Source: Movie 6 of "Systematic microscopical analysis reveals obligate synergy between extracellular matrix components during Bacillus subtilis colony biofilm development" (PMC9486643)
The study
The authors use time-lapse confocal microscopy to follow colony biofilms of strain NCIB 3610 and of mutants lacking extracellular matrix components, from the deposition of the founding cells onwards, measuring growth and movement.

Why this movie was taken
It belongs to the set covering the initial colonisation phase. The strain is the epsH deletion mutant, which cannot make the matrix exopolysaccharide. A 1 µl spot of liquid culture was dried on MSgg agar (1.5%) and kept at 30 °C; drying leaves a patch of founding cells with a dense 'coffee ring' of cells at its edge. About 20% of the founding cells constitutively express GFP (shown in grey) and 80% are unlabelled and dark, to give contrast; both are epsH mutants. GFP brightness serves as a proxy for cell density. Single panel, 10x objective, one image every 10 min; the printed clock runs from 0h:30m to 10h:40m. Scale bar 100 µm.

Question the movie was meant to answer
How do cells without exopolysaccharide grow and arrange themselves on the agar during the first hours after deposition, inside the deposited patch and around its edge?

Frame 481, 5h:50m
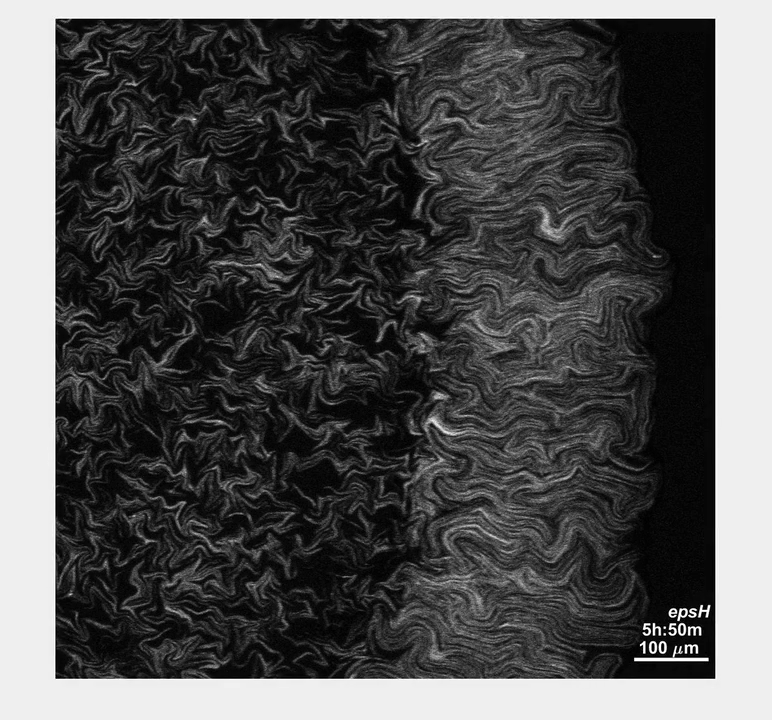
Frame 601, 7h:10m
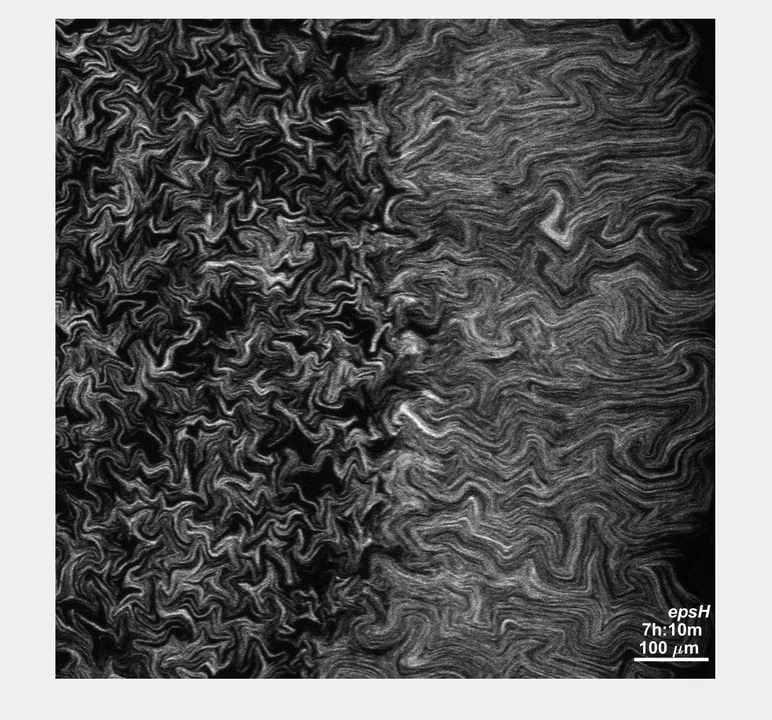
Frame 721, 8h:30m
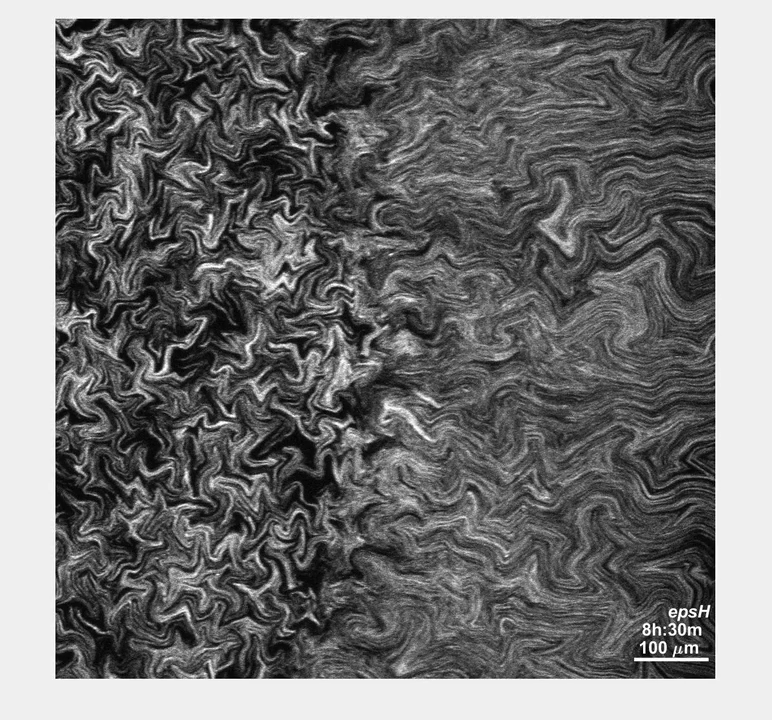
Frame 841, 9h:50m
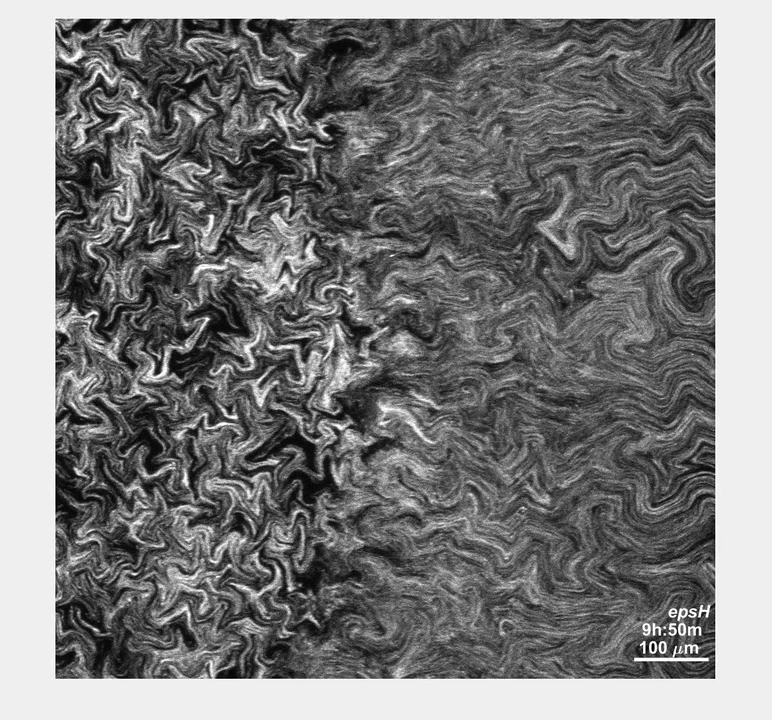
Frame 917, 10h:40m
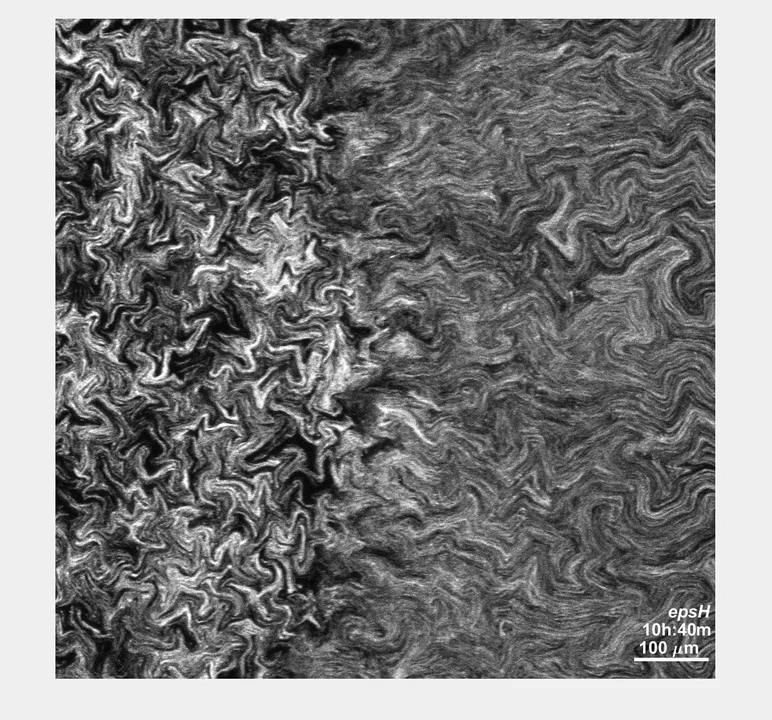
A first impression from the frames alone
Labelled and dark stripes blur in the ring while interior bundles stay sharp. Seen: crisp alternating strands in the inner and middle ring at 7h:10m become grainy and low in contrast by 9h:10m–10h:40m. The hook stands out less from its surroundings, while the outer strands blur later and less. Interior zigzags remain sharp in the same frames, which argues against a whole-field focus loss. Inference: the notes report a GFP plateau here and unchanged fold positions, so kin segregation may be eroding without bulk flow. A second layer with a different arrangement could overlie the first, or chains could be breaking into short, separately moving cells. B. subtilis populations are known to contain both chaining and motile cells, and a mutant without exopolysaccharide may hold detached cells less well. The absence of visible swarming does not exclude local mixing of this kind.

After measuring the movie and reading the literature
Stripes soften as colony fills in; mixing unproven
In one movie each of three strains, the light and dark bands of cell chains in the ring lose some order after about 6-7 hours while the pattern stays largely in place in the mutant studied; stacked cells seen in a flattened image stack are the likeliest cause, but this was not tested in depth and it is not special to the mutant.

The decisive test could not be run: these movies are maximum-intensity projections, so whether a second layer exists cannot be read from them. One prediction of the layering account also failed. Patches whose dark lanes filled most did not lose most order.

What is seen is modest. In the epsH ring, kin bands of labelled and dark chains lose orientation coherence, from 0.55-0.58 to 0.45-0.46 by 10h20, in 40 of 48 inner and 40 of 48 middle patches. Noise does not explain it. The interior is not spared: relative contrast falls 22% there, against 17% and 6% in the inner and middle ring, and 92 of 128 patches lose coherence. Its mean coherence loss is nevertheless small, so the reader's impression is partly right. In the epsH ring the bright strands keep their height above the lanes; the lanes brighten.

Fast mixing is unlikely in epsH. Registered stripes correlate 0.97-0.99 over 10 min, where 20-30% injected foreign stripes would give 0.88-0.96, and stripe variation stays at 0.94-0.95 over two hours, where blending would lower it. Slow exchange survives: 10% per step would be missed, and the two-hour value of 0.89-0.90 matches about 30% change. In WT and tapA tasA persistence is poorer (0.83 and 0.68; 0.76 and 0.30); growth, movement or registration failure could do this, so I claim nothing about mixing there.

The softening occurs in 3 of 3 strains, one colony each, including wild type, so the argument from missing exopolysaccharide fails. I draw no strain ranking.

My best account, about 65%, is chains stacking with another course beneath a projection. For it: the old pattern loses weight while total variation is nearly conserved, and projecting a frame with an unrelated field approximates middle-ring coherence, correlation and brightness. Against it: the failed patch test, too low a contrast in the simulation, too low an interior coherence, and in wild type a real loss of stripe variation (0.82-0.83), which haze or blending predicts. Haze as main cause gets about 20%, mixing about 10%.

Fig. 2A of the paper shows the same softening in wild type without comment; the Discussion, read in full, does not discuss it. Fig. S1A could not be opened. Multilayering of chaining B. subtilis by about 11 h is known from PMC6533293. What remains is a small measured loss of stripe order with an untested cause. The public raw stacks would decide. I rate it low.

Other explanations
(a) Chains breaking and cells mixing locally, about 10%. Against in epsH: 10-min correlation 0.97-0.99; unrelated stripes injected at 20-30% lower it to 0.88-0.96. Blending also lowers stripe SD to about 0.73-0.80, against 0.94-0.95 seen over 2 h. For: 10% per step would be missed, and the two-hour value of 0.89-0.90 equals roughly 30% injected change, so slow exchange is not excluded. In WT the chained 2-h correlation is 0.83 and 0.68 with SD falling to 0.82-0.83; in tapA tasA 0.76 and 0.30. Growth, movement and registration failure could do this, but these two movies do not exclude mixing. 
(b) Haze or scattering in a thicker mass, about 20% as main cause, likely a contributor. For: rising floor, WT SD loss, 0.3 NA. Against as sole cause in epsH: a uniform pedestal cannot change gradient coherence and total SD is retained.
(c) Tilted focal plane, under 3%: projected stacks, repeats in 3 of 3 colonies.
(d) Display scaling or saturation, about 2%: little saturation, but gamma is unknown.
(e) Continued in-plane folding: likely in the moving outer zone; small in the static epsH ring (0.2-0.3 px per 10 min).

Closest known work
PMC6533293 (opened at passages): nearest. Chaining B. subtilis (laboratory strain 168) buckles and parts become multilayered by about 11 h at 21 C, with vertical lift-off near defects in simulation. Same: chains leave the single layer in the first half day. Differs: isolated cells, no matrix mutants, no labelled and unlabelled stripes. Left as new: only a measured loss of stripe order in three strains, cause untested.
PMC9486643 (source, opened): WT Fig. 2A shows the softening, unremarked.
PMC4403855 (opened at passages): aligned chain bundles one cell layer thick at the edge; different medium and stage.
PMC9122948 (opened at passages): founder density and strain segregation; model not resolved vertically.
PMC11754464 and PMC10019763 (not opened, abstracts only): layer formation in Myxococcus and crisscross myoblast layers, analogies.

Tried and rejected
Noise; saturation and repeated frames; fast churn in epsH; epsH specificity. A patch test linking floor rise to coherence loss found no positive link. My earlier statement that onset follows local density outwards was untested and is withdrawn: coherence peaks at differing brightness and not in strict spatial order. mmc3 is WT expansion, mmc4 an FtsZ movie, mmc6 a different format not analysed.

